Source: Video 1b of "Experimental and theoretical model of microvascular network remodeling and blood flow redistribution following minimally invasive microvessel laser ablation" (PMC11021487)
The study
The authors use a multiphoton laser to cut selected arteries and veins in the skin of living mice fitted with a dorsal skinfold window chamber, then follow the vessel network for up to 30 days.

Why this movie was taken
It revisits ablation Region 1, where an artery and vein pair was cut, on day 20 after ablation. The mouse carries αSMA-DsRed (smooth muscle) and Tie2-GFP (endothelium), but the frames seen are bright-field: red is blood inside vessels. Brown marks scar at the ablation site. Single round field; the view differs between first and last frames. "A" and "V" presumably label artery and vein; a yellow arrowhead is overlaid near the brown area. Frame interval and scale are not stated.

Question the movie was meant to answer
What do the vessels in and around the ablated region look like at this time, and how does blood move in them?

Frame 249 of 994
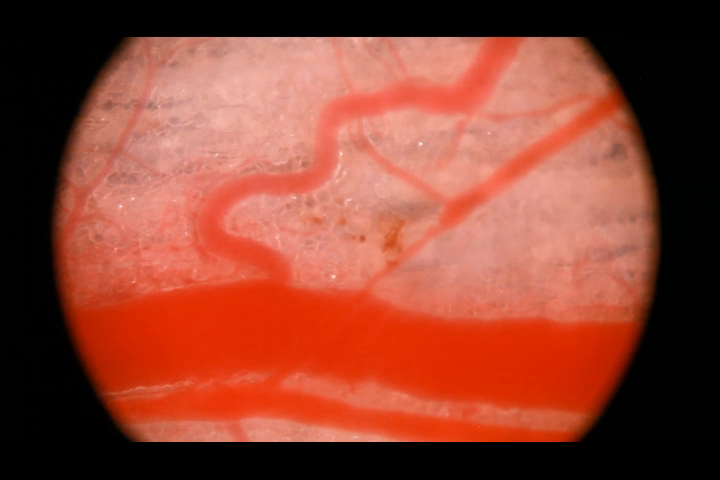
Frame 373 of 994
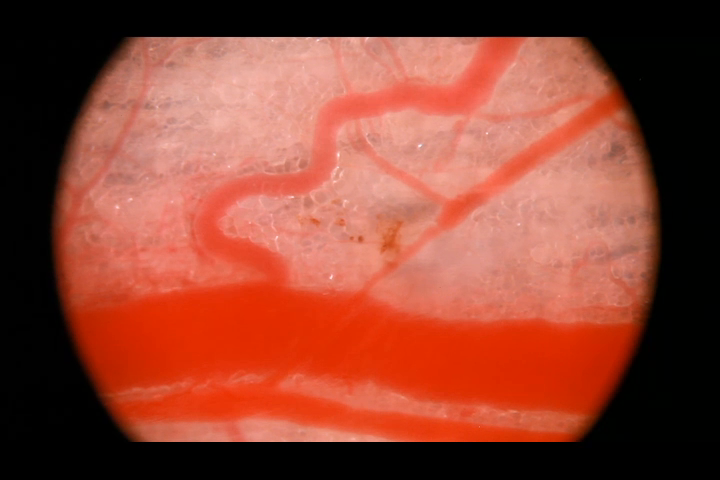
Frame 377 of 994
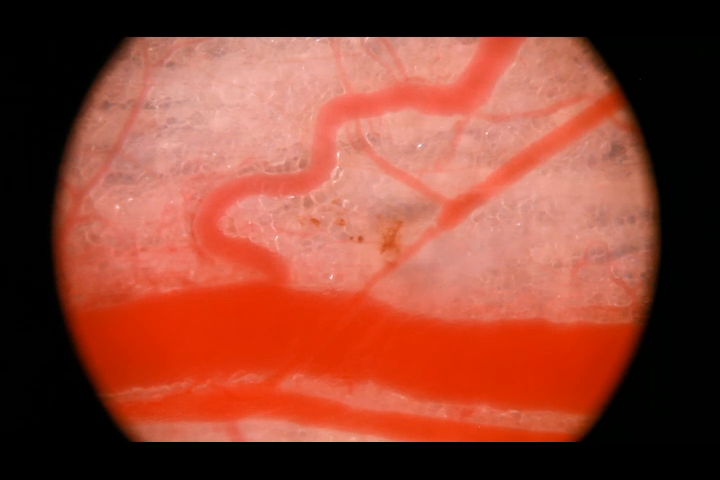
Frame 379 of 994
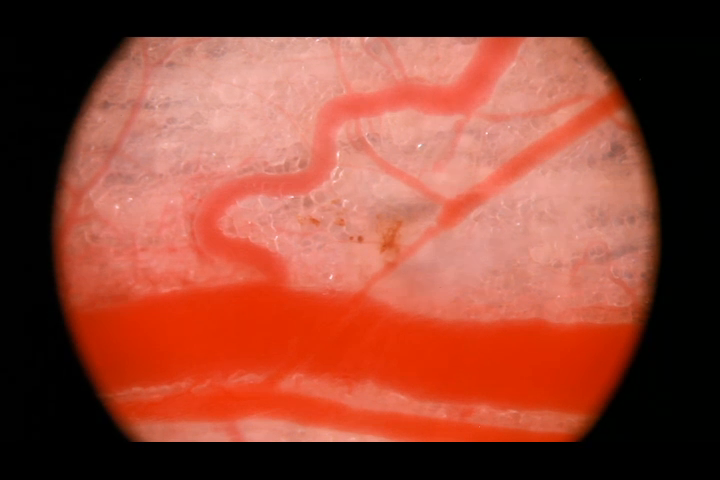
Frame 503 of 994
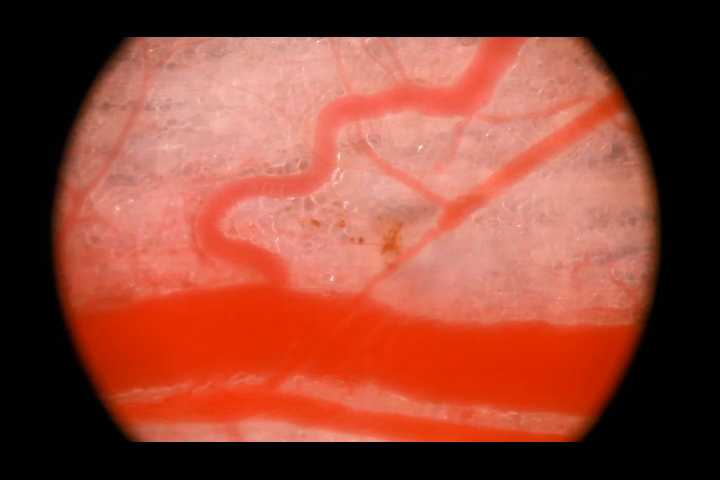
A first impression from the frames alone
Flow shifts from the artery to its side branch without visible calibre change, and total outflow seems to fall. Seen, from my notes: artery streaks slow from about one artery width per 20 frames to one per 50, while side-branch streaks speed up two- to threefold at constant visible calibre. Inference: if the side branch is about half the artery's width (my rough reading), its gain does not replace the artery's loss, so inflow through the thin channel also fell. That separates two causes. Dilation downstream in the side branch (steal) would keep or raise inflow. Rising back pressure along the artery would raise junction pressure, speed the side branch and reduce inflow. The rough balance favours back pressure, though combined changes, such as a weaker supply with steal, remain possible. A shift of this size within one recording suggests that the split at a newly reconnected artery is very sensitive to remote pressure.

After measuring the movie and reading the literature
Rejoined artery's blood diverts into its side branch
In one mouse, 20 days after a skin artery was cut, blood in the rejoined artery drops to under half its speed while its side branch runs about twice as fast at unchanged width, but most of that change falls across an unmarked cut in the movie.

The mouse skin artery in this movie was cut by laser and, by day 20, had rejoined through a thin channel beside the scar. Channel, artery and a small side branch meet at a bulb. The first reader reported that flow shifts from artery to side branch without calibre change, that total outflow falls, and that this favours back pressure over steal.

What counts against it comes first. The change was read as one recording, but the movie is cut between kept frames 377 and 379: the artery's moving-cell pattern, normally matching with median r = 0.80, falls to 0.01. Inside the uncut first clip the vessels do not trade off cleanly; at its end both slow together. Day-20 channel flow could not be measured, so the fall in inflow is untested.

Across the cut, one shift in one junction is real. Artery streaks go from 0.8 to about 0.38 px per frame, side-branch streaks from 0.7 to about 1.4-1.75, a weak fit with a good positive control. Widths do not change. A playback-rate difference cannot move two vessels oppositely. The side branch's share rises from about 18% to about half whatever the rate; the 24% fall in total holds only if both clips play alike.

Day 23 gives the clearest measurement. In one shot with no detected cut, the artery runs backwards into the junction while the channel also feeds it. As the artery slows from 2.05 to 0.6, the channel rises from about 0 to 1.7, and 8 of 9 successive steps are opposite, including a mid-shot rebound; tissue beside the vessels shows near zero. The first channel value may be a static pattern and later fits are weaker. Day 6, day 30 and the first day-23 clip gave no speeds, so this is 1 of 3 other movies.

Seen: these speed changes. Inferred: their cause. Dilation in the side branch's territory should move both day-23 inflows together. A supply change alone fits day 23 but not the day-20 step. Opposing collateral pressure is the one single cause that fits both, but weaker supply plus steal on day 20 is not excluded and no pressure was measured.

The authors already name this cause: their legends cite opposing collateral pressure, stagnation, oscillation and reversal here. The text and figures examined give no day-20 or day-23 speeds for this junction. Diversion between paths sharing a restricted inflow is established theory.

Verdict: a real redistribution seen mainly across an edit, explained in outline by its authors. New are the measured split and the day-23 trade-off, in one mouse.

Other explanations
1. Steal alone (dilation of the side branch's distant arterioles), about 12%. For: artery down, side up. Against: it should raise total outflow, but the index fell 24% (needs equal playback rate); on day 23 it predicts both inflows moving together, but 8 of 9 steps were opposite.
2. Weaker supply plus steal, or other mixtures, about 15%. Fits day 20 and the joint fall inside clip 1; not excluded, since supply and distant vessels are out of view.
3. Supply change alone, about 3%. Predicts both day-20 outflows moving together; true at the end of clip 1, not across the cut. Could explain day 23 alone.
4. Playback-rate difference alone, under 5%. It would scale both vessels alike; the side/artery speed ratio goes from about 0.5 to 0.9 to about 4. It could still distort the total.
5. Focus on another depth, under 5% for the step: sharpness is flat across the cut, widths unchanged. It remains open for the smaller change across the refocus at frames 220-315.

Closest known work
Nearest opened: PMC11021487 (source). Same junction, same opposing-pressure cause, oscillation and reversal. Left as new: measured split at the junction, the edit cut, and the day-23 artery/channel trade-off.
PMC12028601 (opened at passages): theory of diversion between paths sharing a restricted inflow, including outflow-pressure change. Same hydraulic logic; differs in being a lumped model of venous outflow with no rejoined artery or imaging.
Not opened, seen as abstracts: PMC10775362 (preprint of the source); PMC9339966 (modelled flow reversal in brain collaterals); PMC7067739 (pial collateral dynamics after occlusion); PMC7571285 (valve-driven redistribution in artificial networks).
Five searches of openly licensed papers only; absence is not proof.

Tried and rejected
First kymograph lines lay off the vessels, redrawn on a registered mean. The first artery speed table sampled the fading 'A' label, replaced by label-free halves. The first width script crashed, redone. First day-23 lines were badly recentred, retraced, then re-measured in 10 windows with the static pattern removed and a background control. Not measurable: day-20 channel, day-23 first clip and side branch (decoded every fourth frame). Lag-1 and lag-3-only side-branch fits after the cut were not used. Playback rate across the cut was not testable.

